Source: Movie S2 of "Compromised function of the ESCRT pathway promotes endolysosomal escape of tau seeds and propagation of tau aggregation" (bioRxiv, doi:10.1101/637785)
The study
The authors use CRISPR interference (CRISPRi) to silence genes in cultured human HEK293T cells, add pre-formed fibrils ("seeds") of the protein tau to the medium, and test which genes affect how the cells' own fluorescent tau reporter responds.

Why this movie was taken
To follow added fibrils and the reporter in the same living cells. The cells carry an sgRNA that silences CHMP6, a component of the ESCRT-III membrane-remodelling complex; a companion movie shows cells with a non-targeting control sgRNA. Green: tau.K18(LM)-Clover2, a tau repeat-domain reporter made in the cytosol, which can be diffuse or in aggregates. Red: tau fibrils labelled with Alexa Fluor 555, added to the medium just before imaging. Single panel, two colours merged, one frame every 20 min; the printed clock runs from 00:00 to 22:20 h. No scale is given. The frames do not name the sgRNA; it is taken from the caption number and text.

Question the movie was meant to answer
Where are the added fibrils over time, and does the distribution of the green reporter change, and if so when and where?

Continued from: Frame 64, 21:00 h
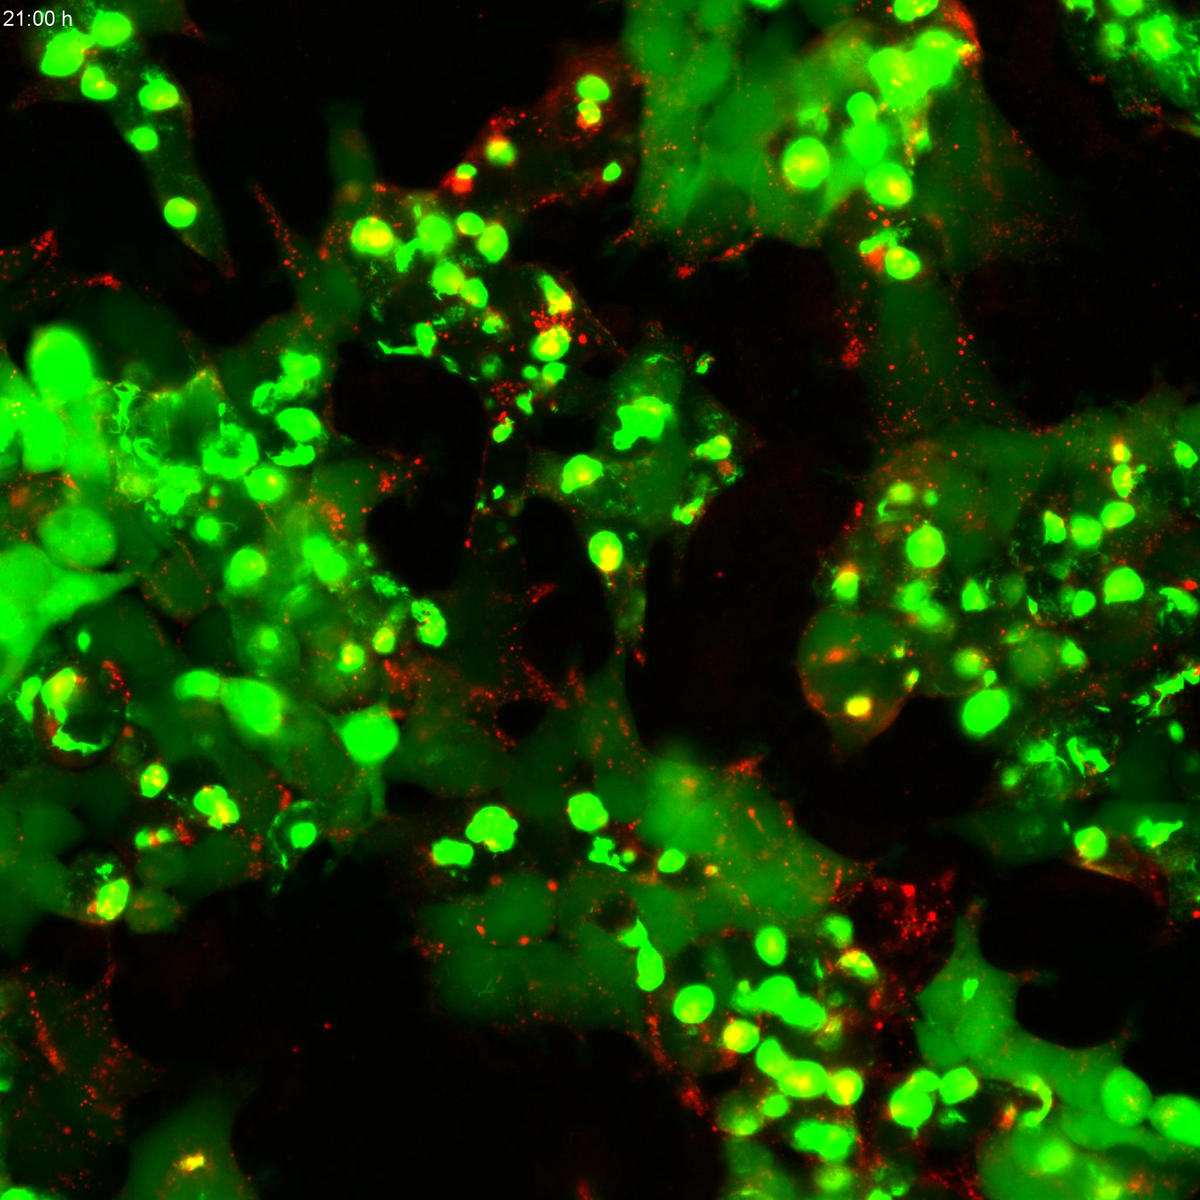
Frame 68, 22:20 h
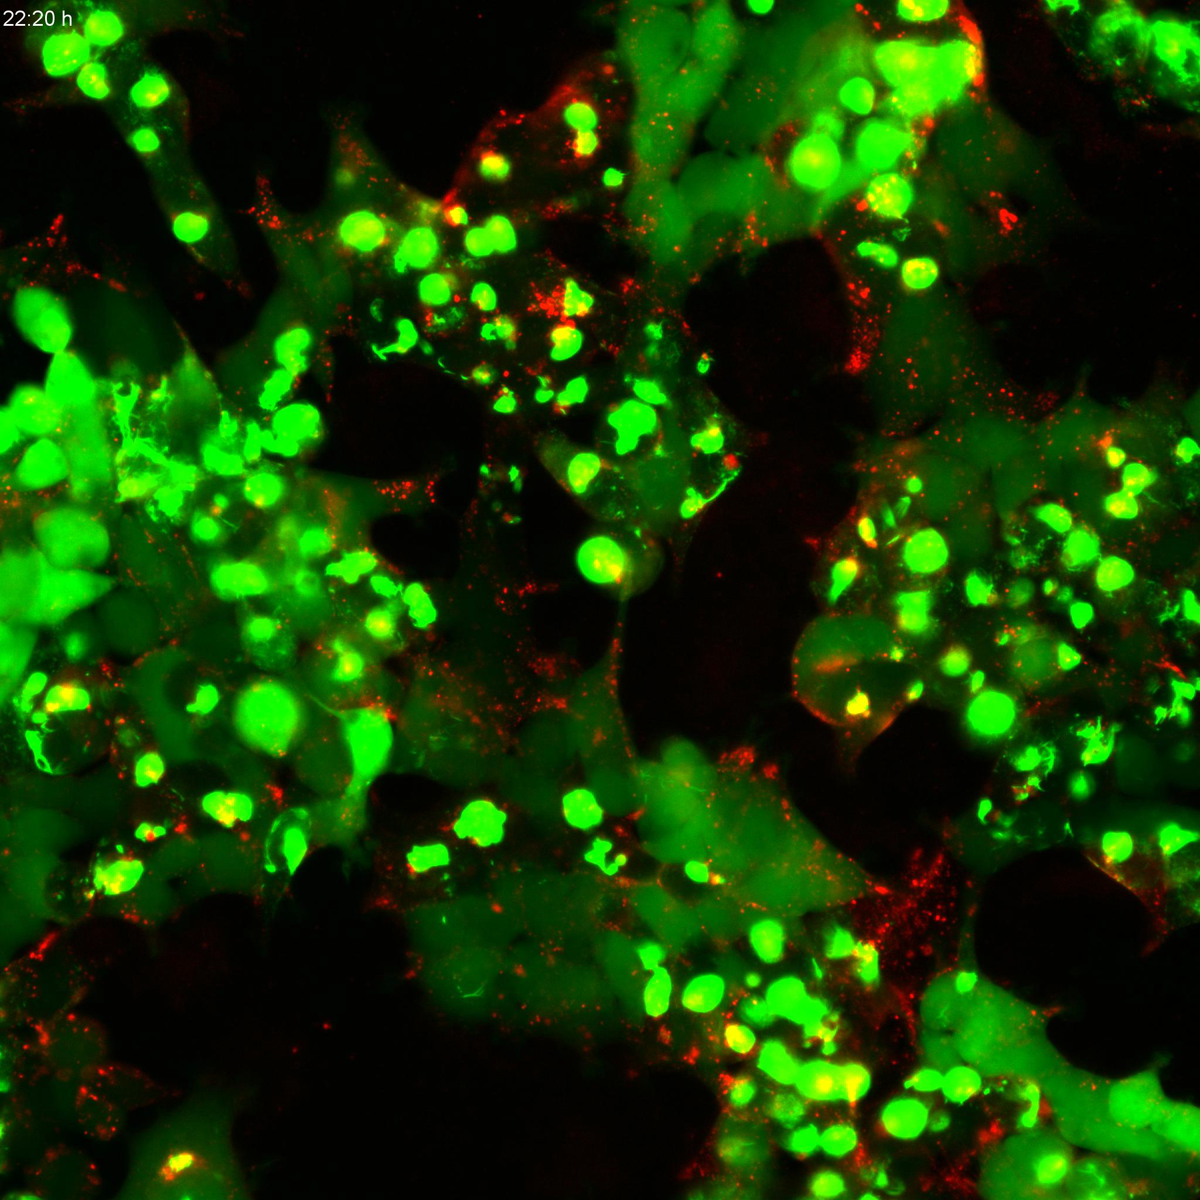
By 22 h, seeded aggregation has converted much of the reporter but still not every cell. In the left island, a bright lobe settles out of a compact pair by 21:40 h as an irregular inclusion in dim cytoplasm, while its neighbour rounds up with smooth reporter. Recruitment and flattening probably both contribute. In a dim cell at the lower edge of the lower chain, a fine branched thread, faint at 21:00 h, brightens and gains specks beside it, a probable new aggregate.

Cells with soluble tau keep dividing: at the left island's top, a smooth bright cell pinches into two bodies by 22:00 h, still joined by a narrow bridge. Below the small cluster, an inclusion-bearing cell retracts and rounds, trailing a thin strand, without losing its inclusion.

Fibrils remain mostly cell-associated puncta, many without reporter. The cell below the right upper island ends diffuse despite its fibrils, so access to cytosolic tau remains a plausible bottleneck. The companion non-targeting control supports a role for CHMP6: at the same time its cells carry fibril signal of similar order, yet almost all keep smooth reporter. Bright compact reporter covers about 0.4% of cell area there against about 10% here. That fits easier seed escape when CHMP6 is silenced, but each condition is a single field and neither movie shows membrane rupture.

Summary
HEK293T cells gather added tau fibrils, and their soluble cytosolic tau reporter is then recruited into inclusions, as expected if some seeds reach the cytosol and template it. At 00:00 h the reporter is almost entirely diffuse, apart from a few earlier puncta in one dim cell, and the few detectable fibrils lie mostly between cells. Fibrils collect on or in cells from about 00:40–01:40 h, form clusters by 06:00 h and keep accumulating to the end; the signal over cells rises more than threefold after 06:00 h. The first probable reporter foci appear beside them from about 04:40 h, and clear inclusions arise in several groups by 08:40 h. From then on, cytoplasm dims around growing inclusions, consistent with recruitment outpacing synthesis, though cell flattening contributes. Conversion is asynchronous: the lone cell converts at about 10:00–10:40 h and the left island's interior from about 11:20–12:40 h. By 22:20 h inclusions are widespread and have survived cell rounding, movement and apparent division, yet some fibril-carrying cells remain diffuse.

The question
The movie answers it clearly for reporter distribution and partly for fibril location. Fibrils go from sparse specks in the gaps (00:00–00:20 h) to cell-associated puncta (03:00 h), clusters (06:00 h), then a mixture of inclusion-associated fibrils and dispersed puncta, many without reporter (13:20–22:20 h). A merged view without membrane or endosome markers cannot separate surface-bound, enclosed and cytosolic fibrils. The reporter changes from diffuse to focal, first near fibril clusters (about 04:40–06:00 h), clearly by 08:40 h, and in most groups by 17:20–22:20 h. In the companion control movie, fibrils accumulate over cells at a similar pace, but few bright inclusions form; focal reporter stays near 0.5% of cell area or less, against about 3% at 11:00 h and 10% at 22:20 h here. CHMP6 silencing is therefore associated with much more aggregation for a similar fibril load, although this compares one field per condition.

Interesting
First, fibril load and conversion separate, both between movies and between cells. The cell below the right upper island carries fibrils from about 06:20 h but stays diffuse, whereas the lone cell converts about nine hours after its first fibrils. Rare seed escape may be limiting; other work shows tau assemblies escaping damaged endomembranes to seed cytosolic tau (PMC5818177), though a recent screen argues that endocytosis is not required for seeding (PMC13671035). I am moderately confident. Tracking single cells with a galectin reporter of endolysosomal damage would test this, with reporter level measured to exclude expression effects.

Second, inclusions take several forms: compact bodies, threads, and rims around round outlines (13:20 h), with rods appearing in one dim cell at 18:40–19:00 h. These could reflect different sites or aggregate structures; perinuclear rings following cytoplasmic aggregates are described in another HEK293T biosensor (PMC12934672). The variety is clear, its cause uncertain; nuclear-envelope markers and correlative electron microscopy would help.

Third, cells holding aggregates appear able to divide: one in the upper island (09:40–10:40 h), one inside the left island (11:20–12:20 h) and one in the lower-right group (18:40–19:40 h). Focal reporter is seen in both bodies in the left island, but in only one in the lower-right group. Division might therefore either spread aggregates or leave one daughter free of them. Confidence is moderate because there is no chromatin label; adding one, with lineage tracking, would test it.

